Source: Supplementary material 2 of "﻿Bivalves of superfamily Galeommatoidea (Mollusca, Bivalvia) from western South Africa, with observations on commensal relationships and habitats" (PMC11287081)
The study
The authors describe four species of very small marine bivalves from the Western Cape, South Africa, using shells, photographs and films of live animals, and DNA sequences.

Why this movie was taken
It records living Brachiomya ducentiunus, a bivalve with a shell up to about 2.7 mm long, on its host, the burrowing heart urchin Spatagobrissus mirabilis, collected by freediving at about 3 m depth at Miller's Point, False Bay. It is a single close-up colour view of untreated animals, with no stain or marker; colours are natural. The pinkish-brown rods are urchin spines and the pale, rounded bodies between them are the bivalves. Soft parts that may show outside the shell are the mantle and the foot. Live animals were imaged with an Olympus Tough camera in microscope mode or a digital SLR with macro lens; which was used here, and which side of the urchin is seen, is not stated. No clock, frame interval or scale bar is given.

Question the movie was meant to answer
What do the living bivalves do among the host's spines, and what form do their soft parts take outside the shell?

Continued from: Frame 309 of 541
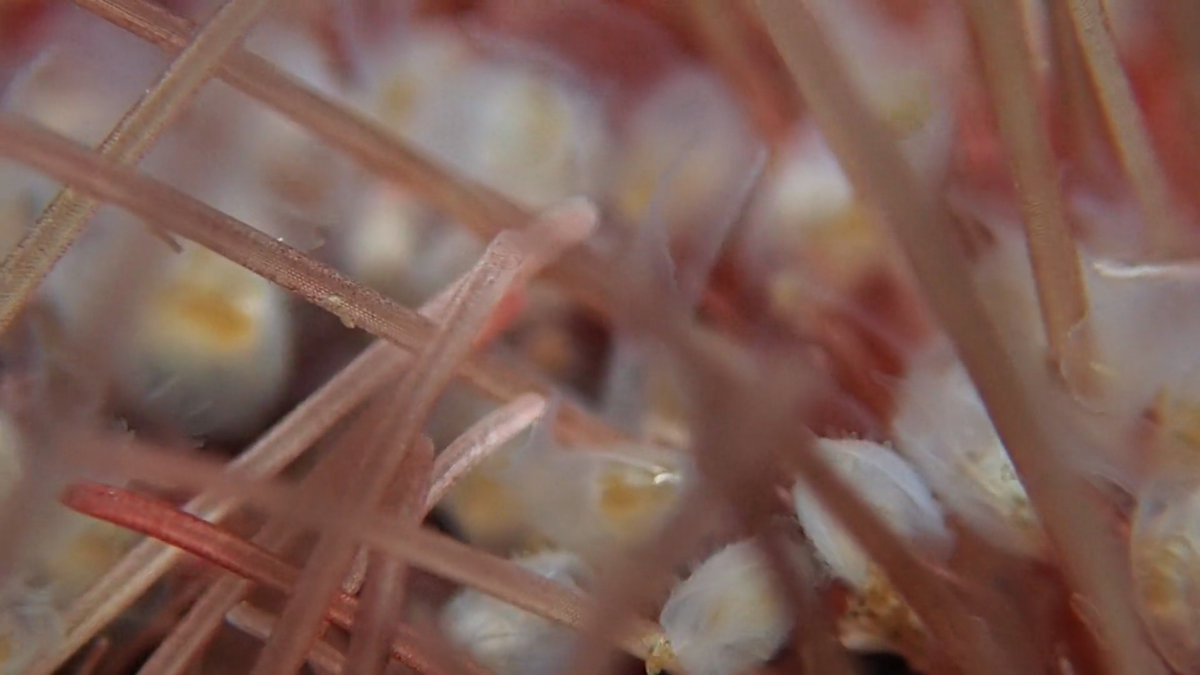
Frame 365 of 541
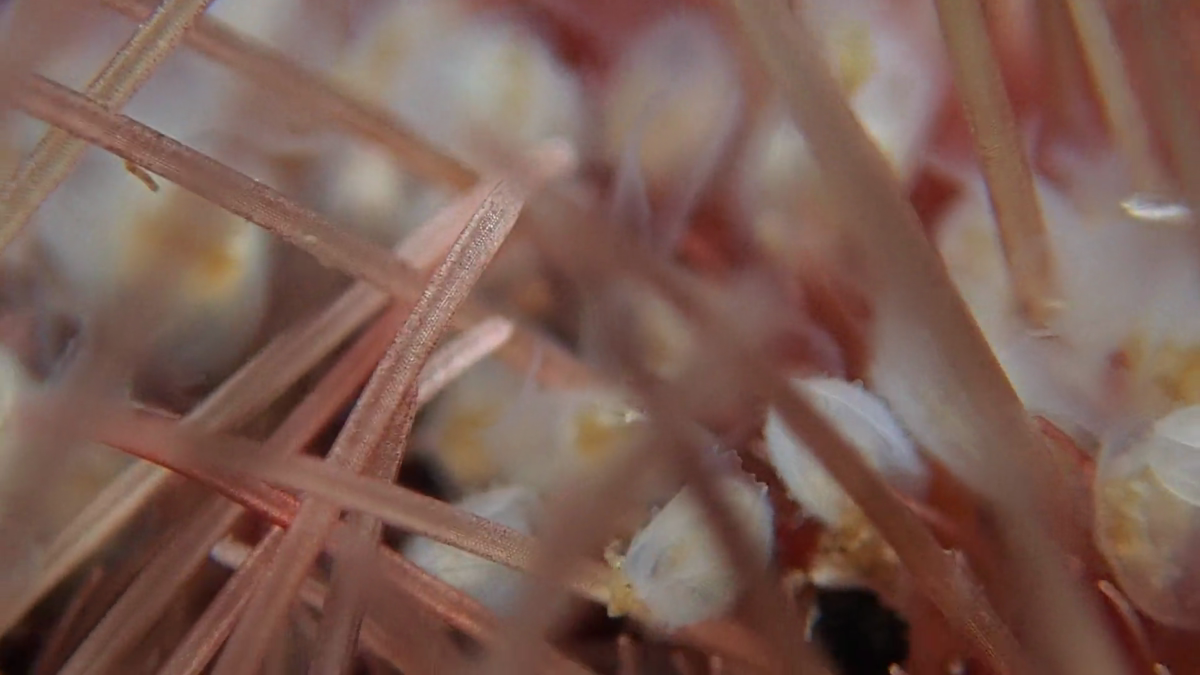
The small animal beside the central one now reveals a broad, translucent mantle skirt beyond its rounded end. The skirt has a scalloped edge set with pointed papillae and rises clear of the opaque white body beneath it. This is the best view so far of mantle extending past a bivalve's shell. It comes out from behind a crossing spine near the start of the interval and then stays out, so it was probably extended already. The central animal keeps its bumpy fringe, and the amber-marked bivalve keeps its slender process standing, probably a mantle tentacle. Pale, finger-like projections also appear briefly beside the far-left animal before blurring. Exposed papillae across the group would suit touch or chemical sensing among crowded spines.

None of the bivalves visibly crawls, closes or shows a foot, and the host's spines give no clear sign of active movement. A blunt tip passes from one side of a nearer spine to the other and back, as expected from a rocking viewpoint.

At the far right, more of a rounded animal comes into view, with a white, smooth-edged plate and granular amber tissue inside a clear border. The plate may be shell partly covered by mantle, or gill seen through clear shell. The clear sleeve remains extended as two converging edges, without resolvable pumping.

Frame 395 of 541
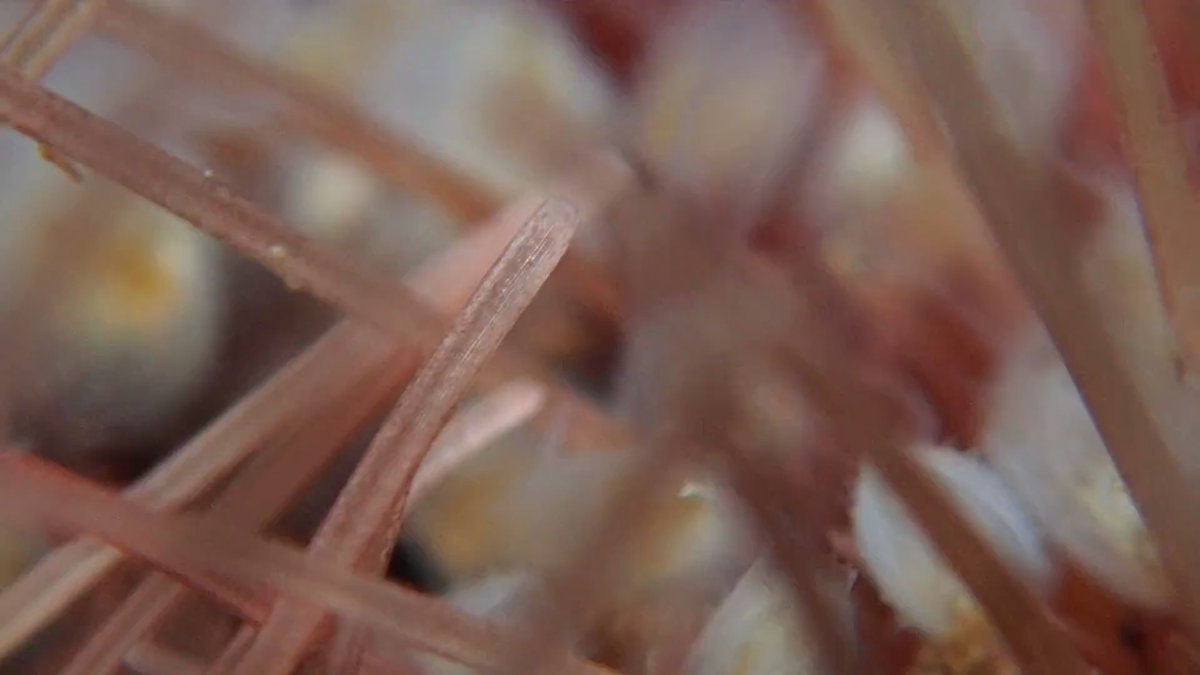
The bivalves remain lodged with soft tissue out, and none visibly crawls, closes or shows a foot. The whole scene slides and enlarges together as the view moves closer, so the host's spines again need not have moved.

The central animal keeps its fine fringe along its edge while a spine lies across the line of sight to it, and its small neighbour's papillae show briefly before blurring. A pale line runs lengthwise inside the central animal's border, perhaps a mantle fold or the shell edge beneath the mantle.

Granular yellow-brown material sits at the lower end of both these animals, but its setting differs. The small animal's clump lies where the tip of a host spine meets it, so the spine may be what holds the material. The central animal's clump is coarser and rests with a pale flake on a dark, solid-looking body, which fits trapped sediment. Mucus-bound faeces or rejected particles remain possible, but no expulsion is seen. A small pinkish projection beside the central animal is probably a host tube foot or pedicellaria. The clear sleeve fades with focus, so its state cannot be judged.

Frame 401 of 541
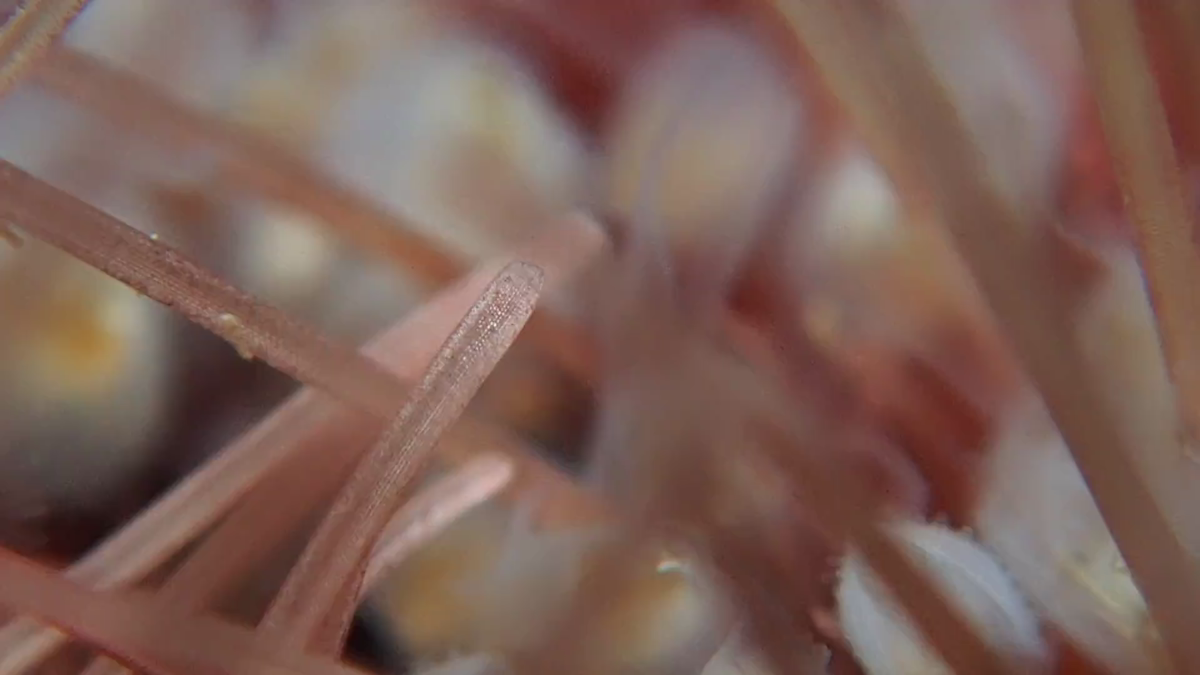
The bivalves stay lodged with soft tissue extended, and none visibly crawls, closes or shows a foot. Animals and spines slide the same way as the viewpoint drifts, so the interval adds no evidence of host spine movement.

The central animal still carries its fine fringe, and the pale line inside its border persists, so that line is a lasting structure, such as a mantle fold or covered shell edge, rather than a passing glint. The thin curled membrane beside it also stays out. The upper amber-centred bivalve keeps a broad translucent border around its organs, which could be expanded mantle or clear shell.

Focus rises onto the nearer host spines, which show fine lengthwise ribs with a beaded texture, probably the porous calcite skeleton under thin living tissue. Small yellowish grains keep their places on one spine, so they are attached, probably as sediment stuck in mucus.

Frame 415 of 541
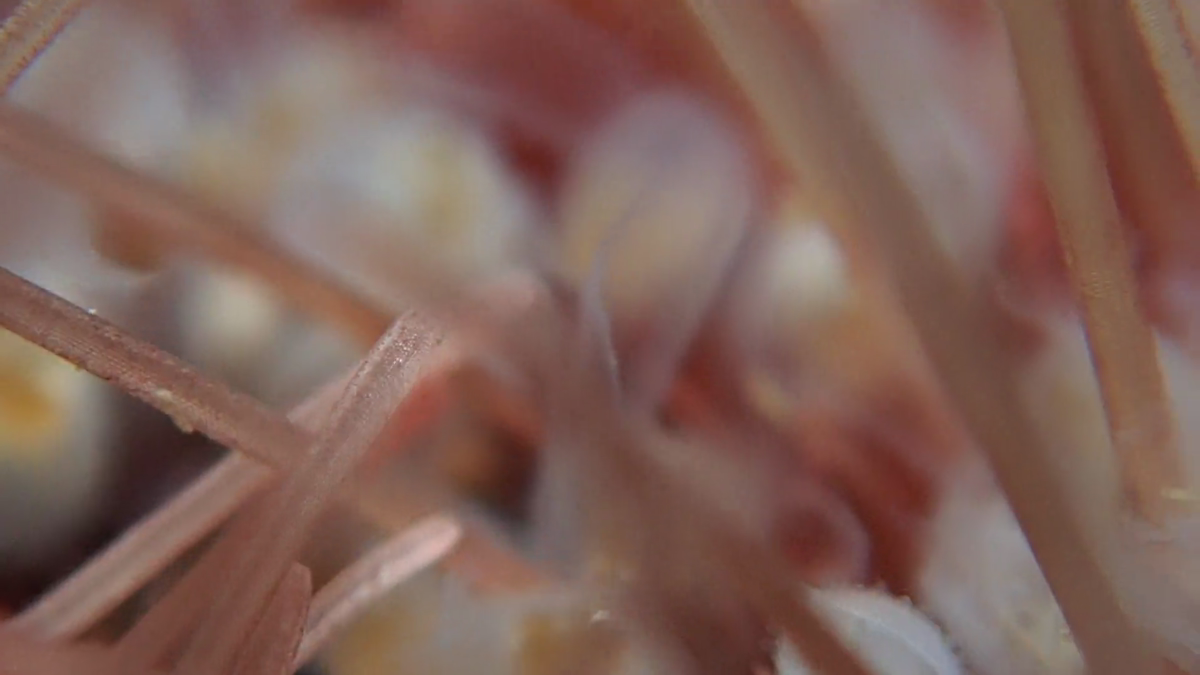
The bivalves stay settled with soft tissue out, and none visibly crawls, shuts or shows a foot. The nearest host spine slides further than the animals behind it, and another blunt spine tip emerges from behind its shaft. A shifting viewpoint explains both, so active spine movement remains unproven. The grains on the crossing spine keep their places, supporting their attachment.

The clear sleeve regains a fine, curved free edge in front of the upper amber-centred body, so its earlier fading was focus rather than withdrawal. Its edges still narrow downward, as expected of a mantle gutter or funnel, but the upper body's border seems to run into it here, and overlap keeps its owner uncertain.

The membrane beside the central animal now looks like a nearly closed ring with host red showing through. That could be an open mantle tube seen end-on or a host tube-foot disc; it shows no clear closing. The central animal's fringe stays out as it slips toward the edge of view.

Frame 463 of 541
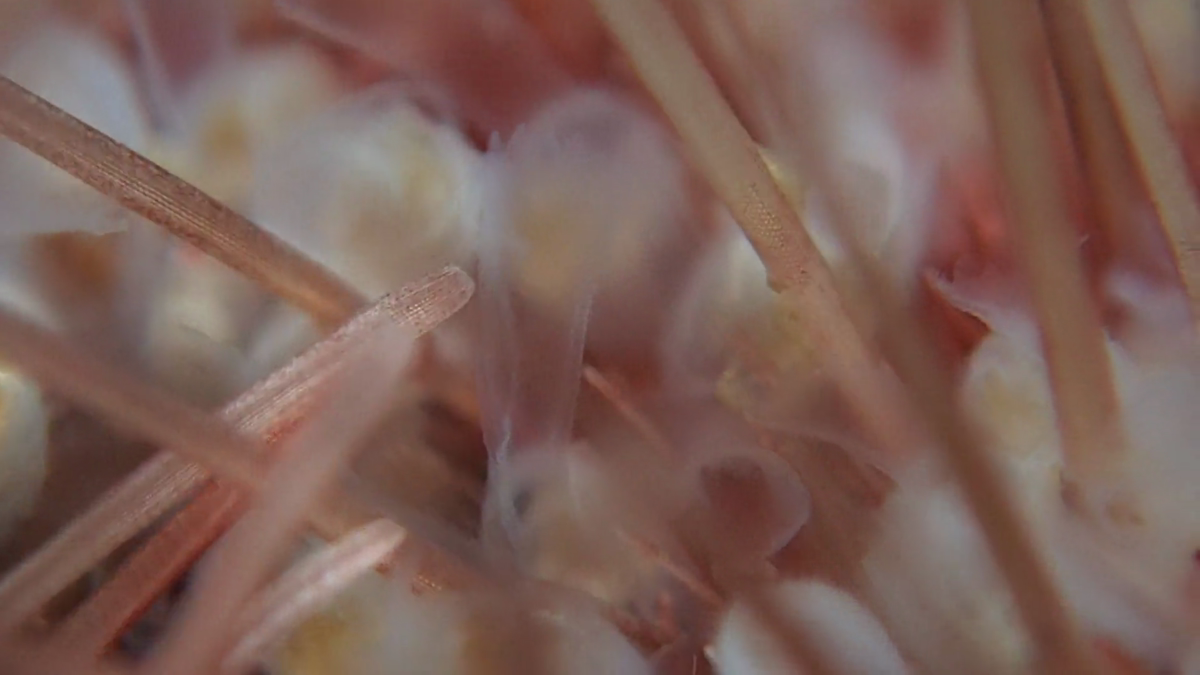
The thin-walled ring above the central animal opens wider while the bivalves otherwise stay lodged with soft tissue extended. A thick-lipped, nearly round mouth becomes a broader one with a thinner wall, and its rim gains roughly a fifth in width while two nearby host landmarks keep almost the same separation. A change of magnification would not do this, so the lip probably flared, although a turn of an uneven rim could contribute. A flaring membranous tube suits a mantle siphon; the heart-urchin commensal *Waldo arthuri* has a trumpet-shaped, non-papillate exhalant siphon (PMC3713335). A host tube-foot disc is less likely, and the ring's owner is hidden.

No bivalve visibly crawls, shuts or shows a foot. Focus sinks past the nearer spines while the viewpoint swings, and the blunt red spine tip that emerges and is covered again needs no host movement.

The clear sleeve slides sideways across the upper amber-centred body while its narrow base stays at the lower animal, beside a dark spot. The apparent join with the upper body was therefore probably overlap, and a long mantle funnel rising from the lower bivalve again fits best. Such a funnel could draw in water from above crowded neighbours.

Yellow granular clumps also lie against bivalves farther right before spines partly hide them, so mucus-bound waste or sediment seems common in the colony.

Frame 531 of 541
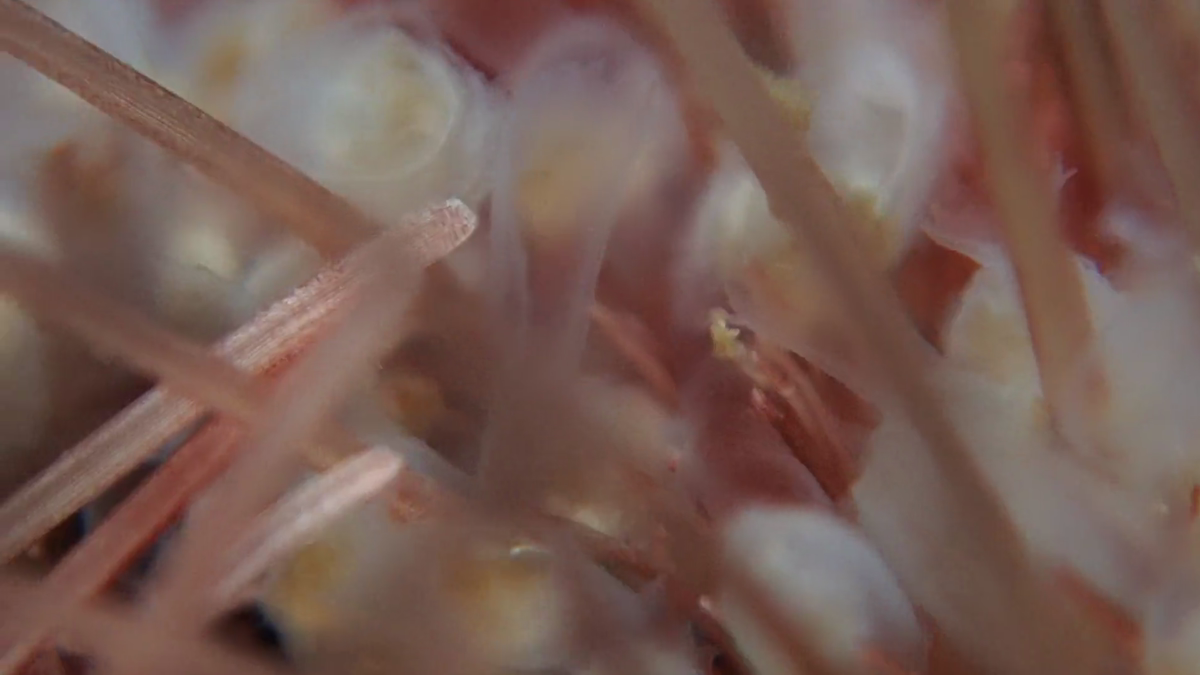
The thin-walled ring goes on opening and then its mouth disappears from view, the clearest change in soft tissue so far. Its rim widens by about another fifth while nearby host landmarks hold their spacing, which fits a flaring mantle siphon. The rim then drops toward the central animal until mostly the smooth tube wall faces the view. Tilting or partial withdrawal would do this, but the viewpoint also shifts and the rim is partly hidden, so closure is not shown.

The bivalves otherwise stay lodged with soft tissue extended, and none visibly crawls, shuts or shows a foot. Spines cross and uncross as the viewpoint rocks, so host movement remains unproven.

The upper-left bivalve now shows a crisp circular line around its pale yellow organs, inside a wider translucent border. This is probably the shell edge seen through mantle, which would mean soft tissue reaches well beyond the shell; a fold in the mantle could look similar.

The small clump above the central animal comes into focus on the tips of slender, reddish host appendages, perhaps small spines. A ragged clump also clings beside the white-centred bivalve farther up. The host's surface and mucus may therefore help hold this material, so it need not all be bivalve waste.

The sleeve stays extended, but its edges again merge with the upper body's outline, leaving its owner unsettled.

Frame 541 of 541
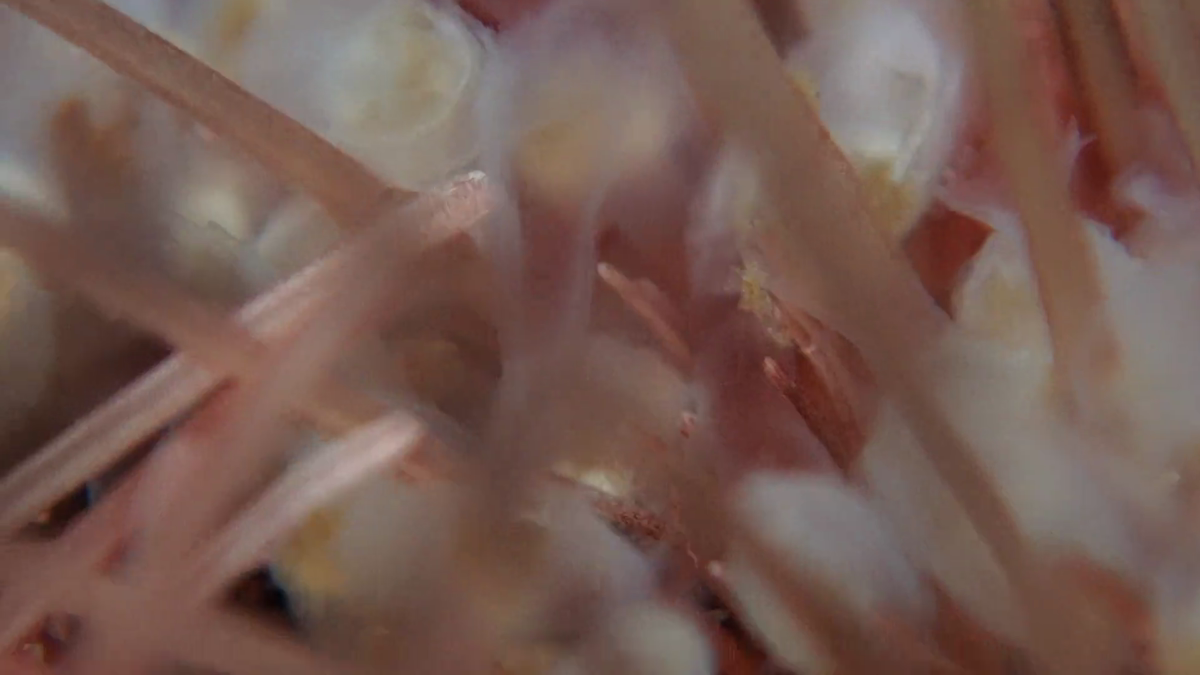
The bivalves end the film as they began, lodged among the spines with soft tissue extended; none visibly crawls, shuts or shows a foot. Nearer spines slide further than the animals behind them as the view drifts, so host movement stays unproven.

Deeper focus shows several slender, blunt-tipped appendages standing from the host's red body wall, probably small secondary spines. The small clump above the central animal stays at the tips of one bundle as the view shifts, supporting the idea that host appendages, probably with mucus, hold it. The yellow clump at the white-centred bivalve's lower end also stays put beside its broad translucent border, so waste or sediment against the animal itself remains possible.

The circular line inside the upper-left animal's border persists, as a shell edge under mantle would. The sleeve still narrows downward without resolvable pumping, and the flaring siphon's mouth does not come back into view. Overall, the film supports settled animals with extended, papillate mantle and one probable siphon that changed shape, but not active feeding or crawling.

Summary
Small *Brachiomya* bivalves live crowded among the spines of a burrowing urchin, probably gaining shelter and water moved by the host. Frames 1–5 show them lodged near the host's body wall, with soft tissue already exposed. Fine papillae fringe several animals from frames 5–21 and reappear whenever focus allows, as in frames 77, 267 and 401. At frames 311–370 one small animal shows a scalloped, papillate mantle skirt beyond its rounded end, and from about frame 232 to 362 a slender process, probably a mantle tentacle, stands from the amber-marked bivalve. A clear, tapering sleeve, best seen at frames 77 and 267, probably rises from one bivalve as a mantle funnel or gutter, but its attachment was never resolved. The clearest change in form is in a thin-walled tube above the central animal. Its mouth widens by roughly 40% from frame 440 to 488 while nearby host landmarks keep their spacing, and its rim then drops from view by about frame 525. No crawling, shell closure, foot or water flow was identified. Apparent spine movements follow the changing viewpoint, so host activity remains unproven.

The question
The movie answers this partly. The bivalves stay lodged among the spines with soft tissue extended and show no visible locomotion. Their soft parts take at least three forms: papillate margins and a scalloped skirt (frames 77, 267, 311–370 and 401), a probable tentacle (frame 267), and thin funnels (frames 77, 267 and 440–500). All fit mantle. The related *Waldo arthuri*, on another heart urchin, has a papillate reflected mantle, long tentacles and a trumpet-shaped exhalant siphon (PMC3713335). A folded opening in a lower animal at frame 77 may be a mantle aperture. Shell edges, attachments and feet are mostly hidden, so the full form is not settled. Feeding, pumping, byssus attachment and slow movement cannot be judged without visible flow, a stable view and a known frame rate.

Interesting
1. One tube flares, and the long sleeve reaches well above its probable owner. The two could be water outlets and inlets, with the sleeve drawing water from above crowded neighbours. I am moderately confident that both are mantle, but less sure which animals own them or which way water moves. Fixed-camera filming with dye or particles, followed by dissection, would test this.

2. Granular clumps recur, but in different settings. One at the small animal's lower end meets the tip of a host spine (frames 85 and 340), one under the central animal rests with a pale flake on a dark body (frame 209), and one sits on slender host appendages (frames 1 and 512). Trapped sediment held by host spines and mucus is a likely source for some; bivalve faeces or rejected particles remain possible. Microscopy, DNA sequencing and timed feeding with labelled algae could separate these.

3. Many bivalves share one small patch of host. On *Brisaster*, *Waldo arthuri* averaged 2.7 clams per urchin in 2011, with up to 23 on one (PMC3713335), so dense groups on a single heart urchin are not unique. Good water flow, shelter or larvae settling near adults could each cause crowding, and preference is unproven. Mapping bivalves and flow over whole urchins, plus larval choice trials, would test it.

